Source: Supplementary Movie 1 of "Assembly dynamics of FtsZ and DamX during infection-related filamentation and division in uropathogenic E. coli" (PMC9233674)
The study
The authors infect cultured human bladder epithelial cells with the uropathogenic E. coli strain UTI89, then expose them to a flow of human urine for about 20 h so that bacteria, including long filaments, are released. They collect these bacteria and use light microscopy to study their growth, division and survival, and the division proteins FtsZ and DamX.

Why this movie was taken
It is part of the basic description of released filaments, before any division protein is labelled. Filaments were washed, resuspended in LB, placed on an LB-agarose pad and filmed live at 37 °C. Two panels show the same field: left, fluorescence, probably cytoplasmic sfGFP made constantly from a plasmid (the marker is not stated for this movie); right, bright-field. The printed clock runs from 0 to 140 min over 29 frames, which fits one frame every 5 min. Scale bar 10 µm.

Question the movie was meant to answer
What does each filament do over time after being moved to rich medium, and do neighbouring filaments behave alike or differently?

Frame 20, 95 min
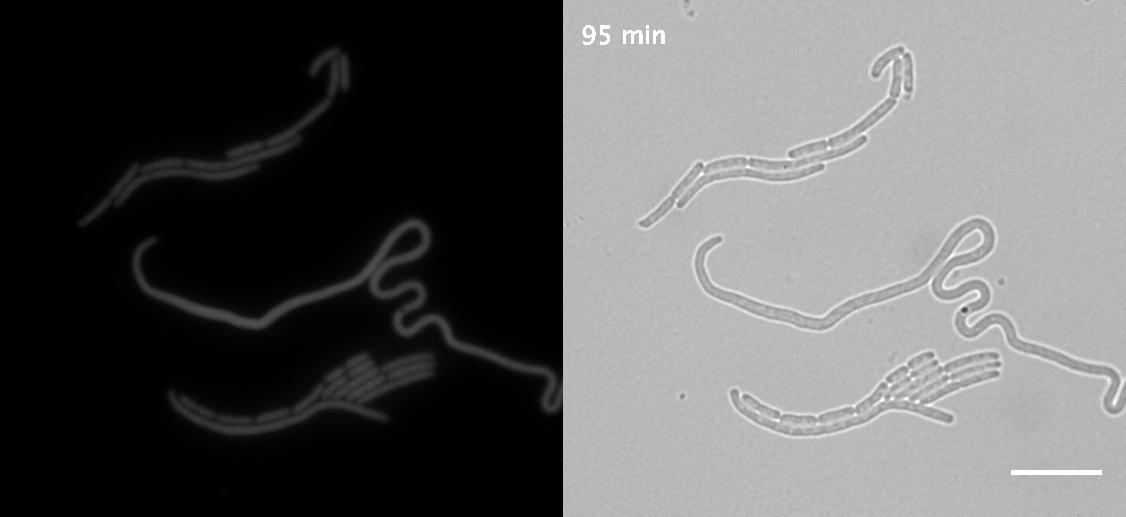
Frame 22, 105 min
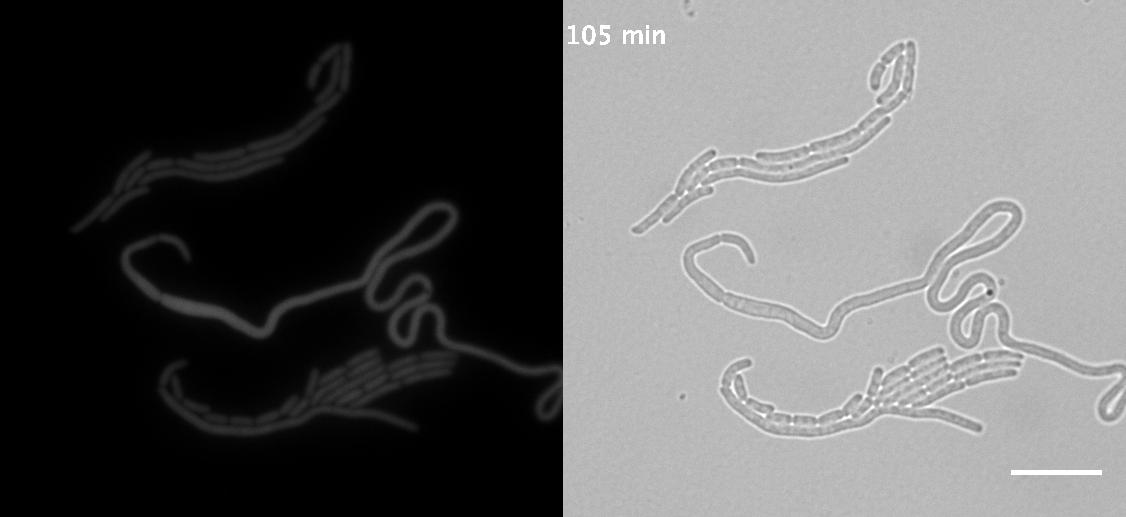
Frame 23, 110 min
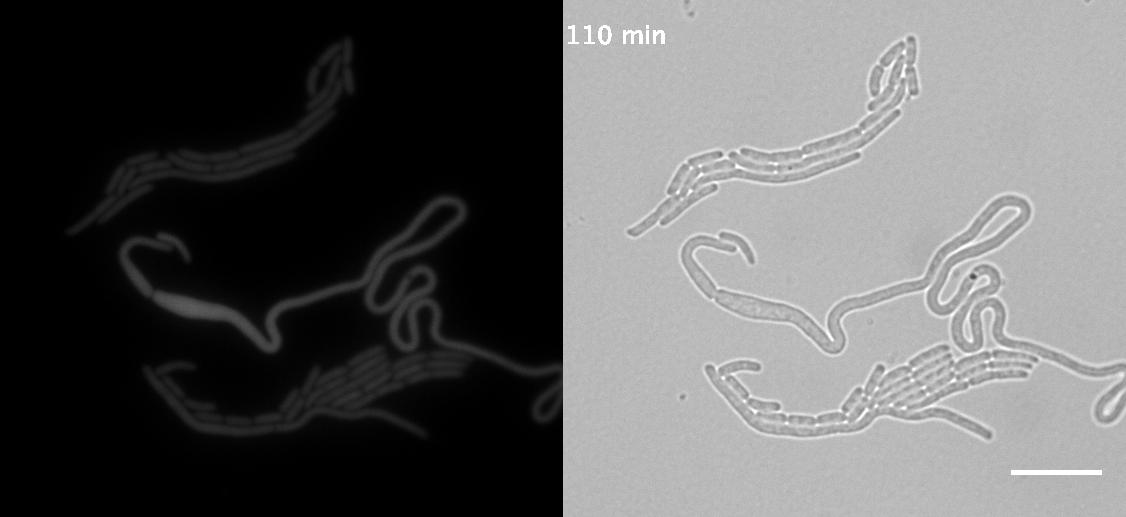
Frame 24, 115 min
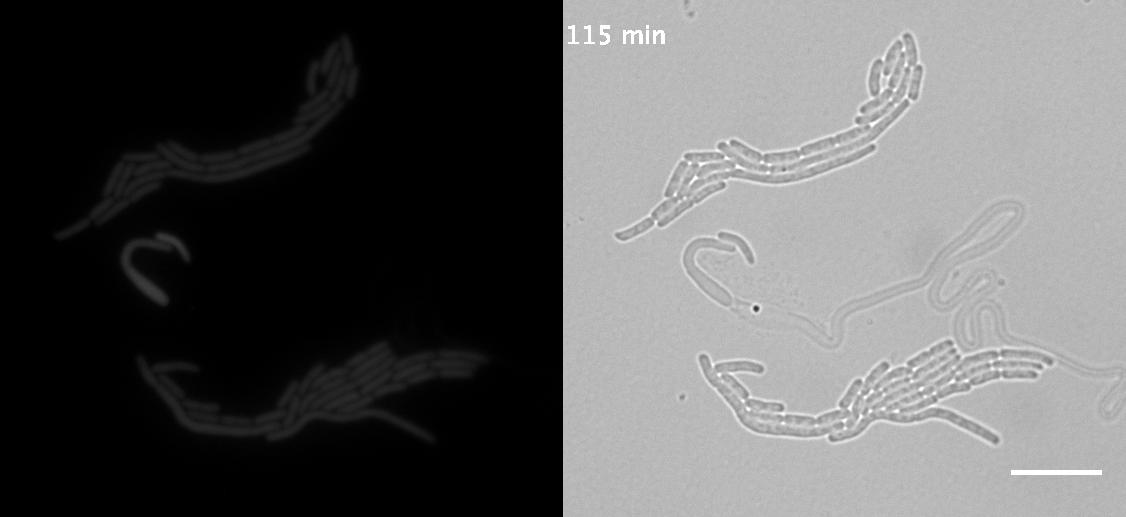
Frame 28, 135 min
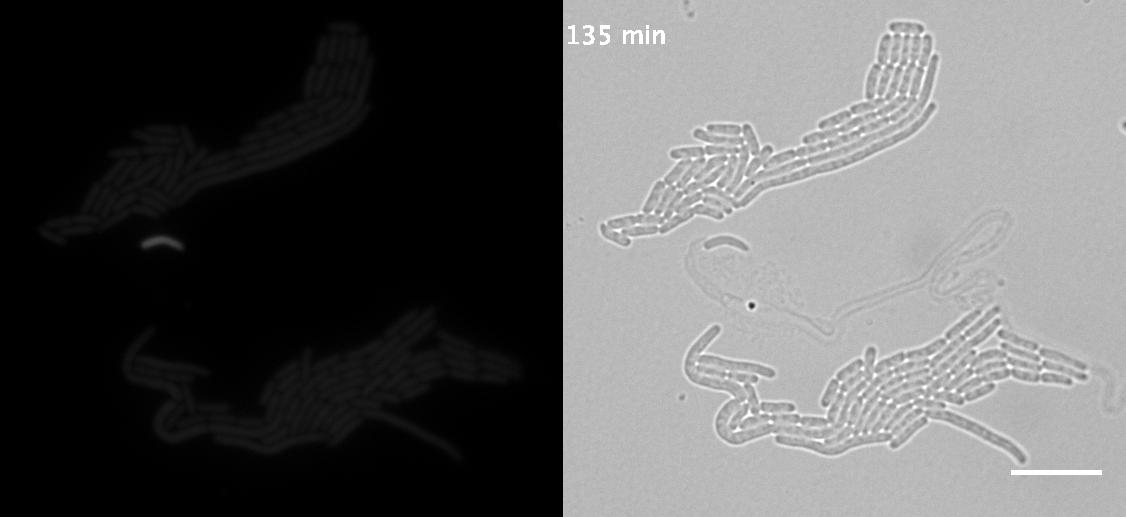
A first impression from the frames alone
Lysis jumps across a fresh septum within about five minutes while the separated end rod survives. Seen: the main body is empty at 115 min while the hooked neighbour is still fluorescent, and the neighbour is empty at 120 min. The end rod, already free with its own pole, keeps its reporter. Inference: when one side of a young septum loses turgor, the other side may load an unfinished pole with one-sided pressure and burst it. A wall defect inherited by both compartments is the main alternative. The survivor is the piece whose septum had finished, which fits both readings, so timing and breach site are the discriminators.

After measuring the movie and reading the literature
Neighbouring parts of a dividing filament burst successively
In one swollen bacterial filament the main part burst and the piece across a newly formed wall burst less than ten minutes later, while the two end pieces kept their contents; whether the first burst caused the second was not tested.

What was not tested comes first. No measurement here tests whether one burst caused the next. The neighbour's breach site could not be found, frames are 5 min apart, and the one possible internal control is ambiguous. Everything below concerns one filament.

When this long middle filament dies, its parts empty in order. A septum gap is visible on the left at 105 min, with an end rod beyond the hooked neighbour. The main body is full at 110 min and a ghost at 115. The hooked neighbour is full at 115 and a ghost at 120. The end rod keeps its fluorescence to 140 min. Both channels show this, so the observation is confirmed. The septum was closed to GFP, because the neighbour's signal hardly changed while its partner emptied.

Supplementary Movie 2 contains the same filament (match 0.997-0.999 at identical frames) and shows its far end. There a second end rod keeps its reporter for at least 25 min after the body empties. So across three septa, the partner emptied within 10 min at one and held at two.

The proposed cause is one-sided pressure on an unfinished pole. Against it, the main body was widening before the left gap appeared, from 1.22 µm at 90 min to 1.39 at 100 and 2.19 at 110, and the neighbour's septum-side end was already wide. The septum seems to have cut a swelling region in two. For it, the neighbour widened slightly more after its partner emptied. The far rod is weaker evidence than it first appears: its site has no trough at 110 min, but a shallow dip is present from about 95 min, so its septum may be older. Survival of pieces with more finished septa therefore still fits both readings.

I favour a wall weakness shared along the swelling, with sealed compartments bursting separately (about 60%). Pressure-triggered bursting stays at about 20%. Movie 3 shows strands emptying about 15 and 30 min apart, with uncertain lineage; no opened movie repeats the quick pair.

'Survives' means 'keeps its reporter'. Neither end rod lengthened: the left stayed at 4.7-5.0 µm while its signal rose 37-53% depending on threshold, and the far rod ended slightly shorter and brighter. Viability was not shown.

The paper says such filaments elongate and suddenly lyse, and Fig. 1e shows a live end on a dead body. The order of emptying was not in the parts I read; Figs 2-7 remain unopened because no calls were left.

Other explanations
1. Pressure loss across an immature septum bursts the partner (first reader), about 20%. For: lag <10 min at 1 of 1 septum beside the swelling; neighbour slightly wider after partner emptied. Against: 2 of 3 septa in the filament held, although both holding septa may have been more mature; widening began before the first lysis. Not excluded.

2. Independent lysis of already dying compartments, close by chance, about 10%. For: all parts look abnormal, and both survivors do not elongate. Against: close timing, but n=1.

3. Something released by the first lysis, about 5%. Against: end rods and adjacent colonies keep their contents.

4. Leak through an incomplete septum, about 5%. Against: GFP and bright-field density of the neighbour are kept when the main body is empty. Leakage of small ions is untested.

5. Imaging artefact: excluded. Both channels agree, nearby colonies stay visible, and SM2 shows the main body emptying at the same frame.

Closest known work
Nearest opened: PMC9233674 (source; passages and Fig. 1). Same: this filament lyses; live end on a dead body in Fig. 1e. Left as new: the order of emptying across septa, and that the end rods keep their reporter without elongating.

PMC8372035 (opened by keyword): single-cell beta-lactam lysis, turgor and shape changes; the words for septum or sister cells hit only a reference. Differs: drug-treated, no partner lysis in what I read.

PMC10333910 (opened by keyword): lysis probability rises with filamentation under beta-lactams. Differs: drug, whole-cell fates.

PMC4981707 (opened by keyword): UTI89 filament reversal and DamX; nothing on septum-linked lysis in the passages returned.

PMC6760813 and PMC12607732 (abstracts only, not opened): S. aureus daughters splitting before septum completion, and the lysis that can follow. Differs: no partner-triggered burst in the abstract.

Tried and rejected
- My first claim that the far-end septum was equally fresh, and so a clean control against pressure: narrowed, because my own profiles show a shallow dip there from about 95 min.
- Finding the neighbour's breach by subtracting aligned frames 24-26: failed; debris overlaps and the ghost moved several pixels.
- Bright-field halo width: unstable on bends, so only fluorescence FWHM was used; FWHM rises with brightness blur and is wrong where pieces overlap.
- The dark particle as the mid-filament particle carried by outflow: not demonstrated.
- SM3 as a clean control: panels out of step, last fluorescence frame repeats the start, display rescaled.
- Eight literature searches, limited to open-access titles and abstracts.

